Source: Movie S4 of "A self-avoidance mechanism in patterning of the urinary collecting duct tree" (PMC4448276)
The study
The authors grow embryonic mouse kidney rudiments as nearly flat organ cultures, together with simple computer simulations, to ask what sets the spacing and direction of branches in the ureteric bud/collecting duct tree.

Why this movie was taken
It is the example time-lapse of a single intact kidney, with no drug treatment mentioned, used for measuring branch tip movement. The kidney comes from a Hoxb7-cre x ROSA-eYFP cross, so the ureteric bud and the tree it forms fluoresce (shown in grey); other tissue is not labelled by this construct. It was cultured on a 0.4 µm Transwell membrane for a total of 6 days. Frames used for the measurements were 1 h apart; the exact times of the first and last frames are not given. Single panel, no printed clock or scale bar.

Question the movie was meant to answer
How do branch tips move over time in culture, and does their movement vary with their distance from other tips?

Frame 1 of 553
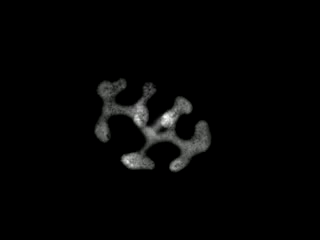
The ureteric bud is an epithelial tube that branches repeatedly to build the kidney's collecting ducts, and here it is already a small tree several generations old. Hoxb7-cre has permanently switched on eYFP in this lineage, so the surrounding mesenchyme, stroma and nephrons forming from the mesenchyme are present but unseen. In other work, cap mesenchyme supplies GDNF, which acts through RET on tip cells to drive proliferation, rearrangement and branching; tips return Wnt signals that induce nephrons, while stalks elongate and mature into ducts.

About nine or ten tips or tip lobes are visible, most of them swollen ampullae on narrower stalks. Several are broad or two-lobed, such as the one at the end of the thinnest stalk, which suggests that they are branching or have just branched. The brightest patches probably mark thicker or overlapping epithelium rather than stronger reporter expression. No tips are touching, and dark gaps, presumably filled with mesenchyme, separate neighbours, although some sister lobes sit close together.

That spacing is what the experiment probes. Tips might simply advance into free mesenchyme, compete for GDNF, or inhibit one another through secreted factors. Following whether close tips veer apart or slow will help test this; a single frame cannot.

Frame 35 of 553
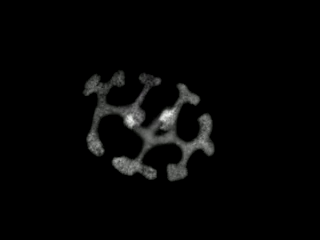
The tree is passing through a fairly synchronous round of terminal branching while its stalks lengthen. The rounded tip on the slender upper stalk widened, then became a T. Its neighbour on the central branch flattened and split into two diverging lobes, mostly late in the interval. On the far side, the long curved ampulla pushed out a second lobe, and the lowest tip there became square-ended, probably about to divide. Behind them, stalks became longer and thinner. In other work, tip cells divide faster than stalk cells, while RET acts mainly on cell movement, keeping cells with stronger signalling at the new tips and leaving others to form the stalks (PMC4760680).

The sister lobes are drawing apart, clearly at the lower pair, where a neck now separates them. Yet some unrelated tips have come closer: the long lower-left tip has advanced toward that pair, cutting the gap by nearly half, and the pair's other lobe is now nearer the square-ended tip. No tips touch, so any mutual avoidance must act at shorter range or has yet to show. The two bright internal patches persist, consistent with overlapping, perhaps vertically directed, branches.

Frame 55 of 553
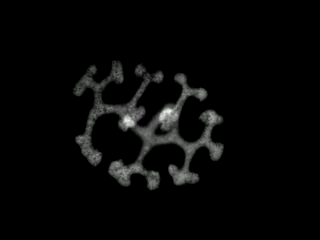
The tree is finishing one round of branching and starting the next. Sister lobes made earlier are becoming separate tips: on both slender upper branches they are now round knobs with narrow necks. On the far side, the long curved ampulla has narrowed into a stalk and its end is already broadening into a T. The square-ended tip has put out two horns. The lower-left ampulla has sprouted an outward bud well behind its leading end, so its daughters are unequal. Tip widening followed by neck narrowing fits local proliferation and cell rearrangement, though neither is resolved here.

Two close approaches noted earlier have stalled. The lower-left tip's gap to the lower pair has barely changed, and that pair's other lobe has turned outward instead of continuing toward the horned tip. This hints at short-range avoidance, but outward growth into fresh mesenchyme could look similar, and the upper neighbouring tips are still converging. The bright internal patches have become more lobed, supporting overlapping branching tips there.

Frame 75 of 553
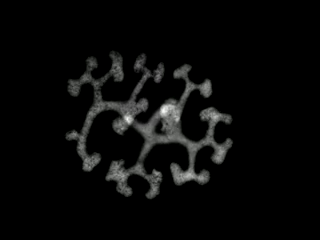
The outer tree has started another round of branching while the necks behind its newest tips lengthen. The round knobs on the two slender upper branches have stretched into bars across their stalks, while the far-side tips have become T- or Y-shaped. The horned tip has resolved into two bulbous lobes. At lower left, the lateral bud is now a knob on its own neck and the leading end has widened into two lobes. Proliferation and cell rearrangement probably both contribute.

The upper tips have largely stopped converging. Their gaps barely change as several bars extend mainly alongside their neighbours, consistent with short-range inhibition, though division across the stalk alone could produce this orientation. Avoidance is not absolute: new lobes on the far-side branches have approached one another, without contact.

One internal patch has resolved into a rounded tip emerging from beneath or above its parent, confirming overlap there. The other has spread across much of the central gap, so apparent contact with the trunk may be projection rather than fusion.

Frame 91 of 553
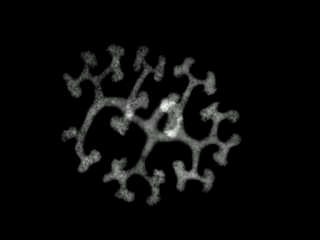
Most outer tips are turning the bars of the last round into paired daughter tips, while lagging knobs are only now widening. The far-side bar facing inward has grown two lobes across its stalk, its round sister has stretched into a similar bar, and the horned tip's lobes have drawn further apart. On the slender upper branches, bars have developed waists, and one outer lobe is already broadening again. The remodelling is gradual, as expected of proliferation with cell rearrangement, and carries the tree's edge outward.

Unrelated neighbours still do not touch, although several facing gaps on the far side have narrowed slightly. Any repulsion therefore does not stop approach at a fixed distance, and outward growth or tip orientation could also keep tips apart.

Inside the tree, the spreading branch has narrowed, reopening part of the central gap, and its end now brightens where it meets the trunk. This supports epithelium overlapping at different depths rather than fusion. The internal tip that had emerged earlier is becoming angular, probably preparing to branch.

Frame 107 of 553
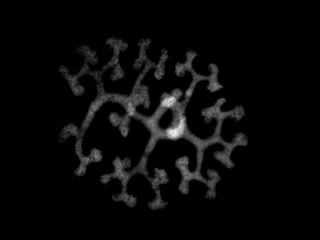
The outer tree is finishing its round of branching: most bars have narrowed at the waist, leaving paired tips on short necks, while slower members catch up. The lowest tip has spread into a T, and the small lateral tip on the long outer stalk has enlarged into a curved bar. Proliferation with cell rearrangement probably drives this.

Unrelated tips still do not touch. Several facing gaps, including the one beside the new T, stay nearly constant as the tree's edge moves outward. That fits short-range inhibition, but uniform tissue expansion could also preserve spacing.

Inner tips are active too. The angular one below the left junction has split into a round lobe and a longer one, and its neighbour has extended a hooked lobe. At the upper bright patch a small lobe now protrudes beside a smooth, rounded end. That smooth end lines up with the thick, unbranched tube from the central junction, so it may be the cut end of the ureter, with the small lobe a tip of a branch crossing it. The central branch has thinned further while its end over the trunk has thickened, probably an ampulla growing at another depth. Tips on both sides of the tree look dimmer as this overlap becomes the brightest spot, so much of the dimming is probably display scaling rather than reporter loss.

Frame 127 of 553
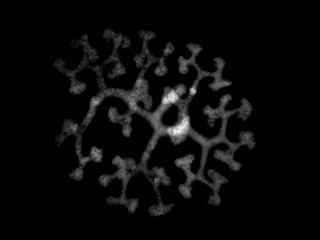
The outer tree is entering another round of branching before every daughter of the last has fully separated. The narrow bar on the upper central branch has resolved into two round knobs on thin necks, while tips on the neighbouring slender branch flatten into broader bars. On the far side, the inward-facing tip has become a cluster of short lobes, and the lowest T has widened on a thinner stalk. Change is gradual, as expected if proliferation and cell rearrangement both contribute.

Inside the tree, tips are now meeting ducts in two places. The branch end lying over the trunk has pushed a rounded lobe out beyond the trunk's other side, and the hooked lobe beside the left junction has bent down until its end meets the main duct, enclosing a small gap. An ampulla growing past the trunk at a different depth explains the first better than fusion; the second could be contact or overlap. Ducts therefore do not seem to hold tips off as other tips might.

Facing gaps in the outer tree stay open although new bars keep extending into them, so avoidance and outward expansion remain hard to separate. A small knot brightening on the slender upper stalk could be a local thickening, a fold or a bud pointing out of the plane.

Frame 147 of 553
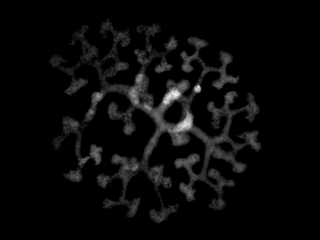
The outer tree is completing this round of branching while some tips grow back toward the interior. On the lower far side, bars have narrowed into paired round knobs. The lowest T is dividing unequally, with one lobe swelling more than its sister. As before, proliferation with cell rearrangement probably drives these changes.

The most informative events are meetings between tips and ducts. On the far-side branch, an inward-growing lobe has reached its own parent duct at the junction, enclosing a small gap. Beside the left junction, the hooked lobe has closed most of its gap and a bright spot has appeared on the main duct where the two meet, as overlap would produce. A tip is therefore not strictly held away from a duct. Gaps between unrelated outer tips remain open, so any repulsion may act mainly between tips.

Inside, the ampulla crossing the trunk has become square-ended, probably preparing to branch. At the upper bright patch, the smooth, rounded end has lengthened without branching, which fits a ureter stump better than a sister tip, and the small lobe beside it is now distinct. The stalk knot has rounded into a persistent bead: a bud directed out of the plane, a fold or a local cell cluster all remain possible.

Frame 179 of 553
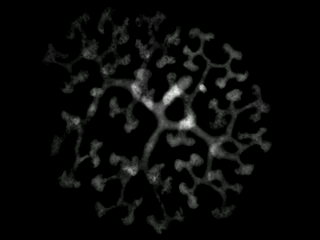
The tree is still branching at its edge while several inner tips grow over neighbouring ducts. The ampulla that had crossed the trunk has split into a two-lobed bar, and its link back to the trunk has thinned and dimmed, opening a gap. This supports passage at another depth rather than fusion. At the upper bright patch, the smooth, blunt end has lengthened as a straight, thick tube in line with the stem from the central junction. It has not branched, so it is probably the stump of the ureter; beside it, a small knob on a narrow neck looks like a true tip.

On the far side, the lobe that reached its parent duct has thinned into a stalk, and the meeting point has brightened, as overlap would produce. A second inward lobe just below now meets its parent stalk in the same way, and the overlap beside the left junction has brightened too. Ducts therefore do not reliably repel tips, although outer neighbours still keep open gaps as their bars resolve into knobs and the edge advances.

The bright bead now protrudes from the side of its slender stalk and is slightly elongated rather than round. That favours a bud growing from the stalk, although a fold or an extruded cell cluster cannot be excluded.

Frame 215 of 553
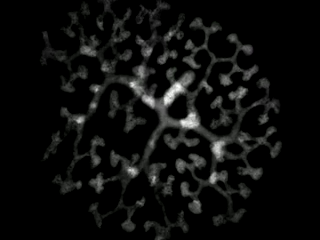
The tree is still adding tips at its edge, and it is now also making a side branch from an established stalk. The bright bead on the slender upper stalk has lengthened into a short neck with a flared end, growing into the open space between neighbouring tips. It was probably a bud pointing out of the plane that has since turned or grown into it; its dimming as it lengthened fits that, since less epithelium is stacked in depth. In other work, new tips arise from stalks in cultured kidneys only rarely (PMC4760680).

Around it, upper bars have resolved into round knobs, and the lowest far-side bar has split into two lobes that are drawing apart. The ampulla that passed the trunk has become an arched T whose lobes are also separating. Proliferation and rearrangement remain the likely drivers.

Where inward lobes met their parent ducts, both spots have brightened, probably from growing overlap or thickening in depth. Most gaps between outer tips stay open as the edge spreads, so avoidance and expansion are still not separable.

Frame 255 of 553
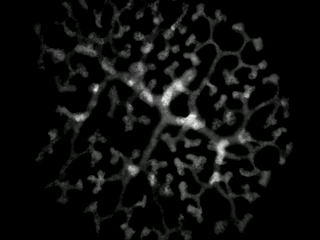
The tree is still branching at its edge, but much of its tips' movement now looks like shared outward spreading. On the far side, outer tips have shifted furthest and those nearer the trunk much less, while the stalks between junctions have lengthened. Stalk elongation, flattening of the rudiment on its membrane, or both could produce this, so tip displacement here is not purely a tip's own advance.

Branching continues within that expansion. One outer far-side bar has resolved into two knobs, and a round lower tip has stretched into a bar. Many inner ampullae have become smaller and more angular, with short lobes, and remain apart. Their modest advance fits inhibition by close neighbours, but limited space or a weaker growth signal could also explain it.

The side branch has lengthened only slightly, keeping its flared end short of neighbouring tips. A junction on the far-side branch has brightened into a new patch, probably another overlap or an out-of-plane bud.

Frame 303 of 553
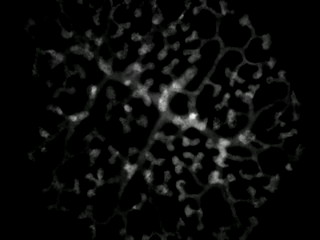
The tree is still spreading outward, but branching has become slower and less vigorous. Far-side peripheral tips have travelled further than interior ones as their stalks lengthened, again suggesting that tissue expansion or flattening carries tips along. Some tips are still dividing: below the central junction a bar has pinched into a dumbbell, and a forked lower tip has separated into unequal daughters. A rounded lobe has also emerged beside the bright lower junction, supporting a branch growing there at another depth.

Many ampullae have shrunk into slim, angular or hooked lobes, and several peripheral tips look ragged on nearly invisible stalks. This could mean weaker proliferation or cell loss as the mesenchymal growth signal falls. The unbranched ureter stump looks dimmer as well, however, so the fading stalks are partly a matter of display scaling and are weak evidence for cell loss; thinning and focus could also contribute.

The side branch has curled its end without advancing much, and crowded inner tips still keep narrow gaps while moving little. That fits mutual inhibition, but slow growth alone would also leave gaps unfilled.

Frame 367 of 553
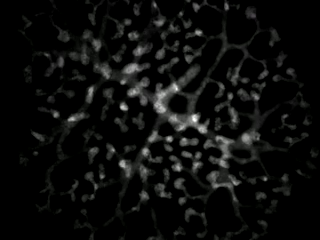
The system is now mostly spreading and remodelling, with little new branching. Far-side peripheral tips are carried outward again as their stalks lengthen, while central tips barely move. Earlier bars below the central loop are narrowing into dumbbells or separate knobs, but I see few fresh, swollen ampullae. The side branch has stretched into a thin hook without forking.

The older ducts are changing too. At several far-side junctions, dim epithelium now fills the crotches between branches, and the enclosed gap there has narrowed. At the lower bright patch, the lobes have drawn apart around a similar dim area. These ducts are probably widening or flattening, perhaps as lumens dilate; sagging on the membrane is also possible.

Many tips look mottled, and several outer ones have faded to ragged remnants. Patchy cell loss is plausible, but thinning or focus drift could contribute. Crowded inner tips keep narrow gaps between them, which fits mutual inhibition but equally a general decline in growth.

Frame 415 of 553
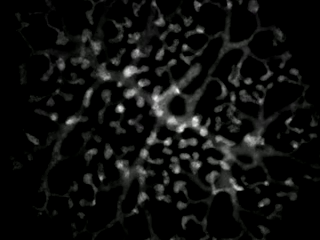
Duct remodelling now outweighs branching. The older ducts are widening, especially around junctions: the arms of the central loop have broadened and its opening has shrunk a little, dim epithelium fills more of the far-side crotches, and the sheet-like area at the lower bright patch has grown. Because this happens gradually at several separated junctions, lumen dilation or flattening of maturing ducts is more likely than local sagging. Without a lumen marker, I can't tell those two apart.

Tips are largely stalled. Several dumbbells below the loop keep their waists without separating, and their spacing hardly changes, while outer tips are still carried slightly outward. One mottled tip cluster beside the far-side branch has broken up into thin, beaded, curled strands with dark holes. Its sharp neighbours argue against focus loss alone, so local cell death or shedding is plausible.

Narrow gaps that persist among stalled tips are weak evidence for active repulsion, since little growth is left to close them.

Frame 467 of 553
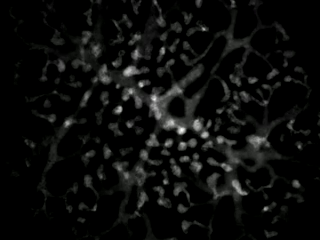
The ducts are still widening while the tips mostly round up in place. At the upper far-side junction the crotches have filled in, and the enclosed gap in the far-side duct has shrunk further. The central loop's opening has barely changed, so the widening is local. That fits ducts dilating or flattening at branch points better than a general sagging of the rudiment, although local sagging there remains possible.

One of the dumbbells just below the loop is gradually resolving into two round knobs. Their centres have not moved apart, so the waist is thinning or fading rather than the tips pushing away from each other. This late separation therefore says little about repulsion.

The fragmented cluster beside the far-side branch has become dimmer and sparser, and peripheral tips on the opposite side have faded further. Continuing cell loss is plausible, but brightness here is scaled to the brightest overlap, so the wider dimming of the tree is poor evidence for it. Crowded inner tips still keep their narrow gaps with almost no movement.

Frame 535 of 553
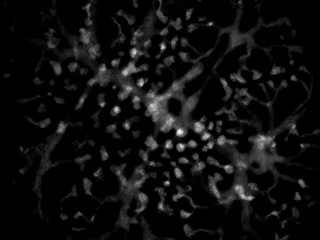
The ducts keep widening around their junctions while most tips hold their places. On the far side, the enclosed gap has gradually shrunk to a pinhole and more of the upper crotches have filled in. The central loop's opening, steady until now, has lost about a quarter of its area as its arms broadened. Widening has therefore spread from the far-side junctions to the oldest ducts near the ureter stump. Lumen dilation and duct flattening still both fit, and general sagging is less easily dismissed.

Branching has not stopped entirely: a club-shaped lower tip has slimmed and developed a notched, two-lobed end, though without the swelling of earlier rounds. Beside the fragmented cluster, a formerly compact tip has become a mottled rosette with dark holes, which suggests that cell loss or epithelial disorganization is spreading locally.

Round tips below the loop keep nearly the same spacing, while the outer duct on the opposite side has drifted outward. Late displacement therefore mostly reflects tissue spreading, and stable spacing alone cannot demonstrate repulsion.

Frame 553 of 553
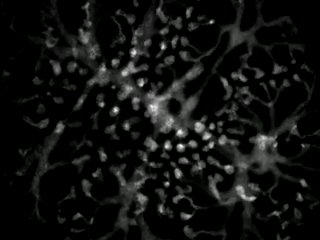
Branching has all but stopped, but the rudiment has not: the ducts go on widening and the whole tree goes on spreading at about the same slow pace as before. The small displacements seen here reflect a short interval, not a halt. Tips at both outer edges shift a little away from the centre, while the round tips below the central loop keep their places and gaps. The loop's opening has lost roughly another tenth of its area, and the far-side pinhole persists but is no larger. The notched lower tip has not divided further, and the rosette keeps its dark holes, consistent with persistent epithelial disorganization.

This late drift cautions against a simple reading of tip speed, since outer tips are carried by tissue spreading and can move faster without any release from inhibition. Across the movie, tips grew over ducts, yet most crowded tips stayed apart even during vigorous branching. That is compatible with tip-specific avoidance, perhaps through a secreted inhibitor, but competition for growth factor and the spacing produced by branching itself remain possible; blocking candidate signals would help distinguish them.

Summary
The ureteric bud tree grows by repeated rounds of tip branching. Each eYFP-labelled ampulla widens, becomes a bar or T, narrows at the waist and leaves two tips on lengthening stalks. In other work, mesenchymal GDNF acts through RET on tip cells, largely by directing their movement into new tips (PMC4760680); neither molecule is visible here.

The tree began with about nine or ten tips or lobes (frame 1). Vigorous, loosely synchronous branching brought it to roughly 85 countable tips by frame 179 and about 145 by frame 260; the count levelled off near 200 from about frame 370. Inner tips also branched, some passing over or under ducts (frames 115–255). A thick, blunt tube on the central junction lengthened but never branched and is probably the ureter stump. From frames 215–303, new tips became smaller and branching slowed, while lengthening stalks carried peripheral tips outward. By frame 367 spreading and remodelling dominated. Older ducts broadened at their junctions and some tips broke up, with spreading and widening still under way at frame 553.

Each image is held for about four frames, so the file holds about 139 different images. At the stated hourly interval that is about 138 hours, close to the six days of culture: vigorous branching lasted nearly two days and spreading dominated from about day four. Because brightness is scaled to the brightest spot, fading is weak evidence for cell loss.

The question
The movie answers this partly. Tips first advanced outward while branching (frames 1–179). Later, peripheral tips moved furthest, while crowded inner tips barely moved (frames 255–553). Several facing gaps between unrelated tips narrowed to about one tip width and then held while the edge kept advancing (frames 35–91), which is what short-range avoidance would produce. The distance was not fixed, since one far-side gap closed further (frames 75–91).

Speed gives less support. In a rough automatic tracking, median tip movement fell to under a third over the movie as nearest-tip spacing roughly halved, so pooling all times would link speed to distance. Within each period, speed was almost unrelated to distance from the nearest tip, sister tips included, but from about frame 110 it rose with distance from the tree's centre. Age and tissue spreading therefore explain much of the variation. Overlap, few early tips and tips leaving the field limit this result. Tip-to-tip inhibition is plausible, but competition for growth factor or space remains possible.

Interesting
1. Growing branch ends meet or cross ducts at several places: the trunk, the ureter stump, the left main duct and three far-side junctions (frames 115–255). Most tips nevertheless stay apart. Mature ducts may lack the cue that separates tips. I am moderately confident of overlap, less so of its meaning. Confocal depth stacks would establish the geometry; placing beads carrying candidate inhibitors, or isolated tips and stalks, near a growing tip would test the cue.

2. A bright bead on an established stalk lengthened into a side branch (frames 107–215), then curled without forking (frames 303–367). Tips forming from stalks are known but rare in cultured kidneys (PMC4760680). It could be a true lateral bud or a terminal branch turning into the plane, and I am unsure which. Depth imaging with RET or Wnt11 staining, plus single-cell lineage tracing, would help decide.

3. Junctions of older ducts broadened, first on the far side, where an enclosed gap shrank to a pinhole (frames 367–535), then around the central loop, whose opening lost about a third of its area (frames 467–553). I am fairly confident of the broadening, but its cause could be lumen dilation from trapped fluid, epithelial flattening or sagging. Apical and basement-membrane staining in optical sections would separate these; blocking fluid secretion would test dilation.

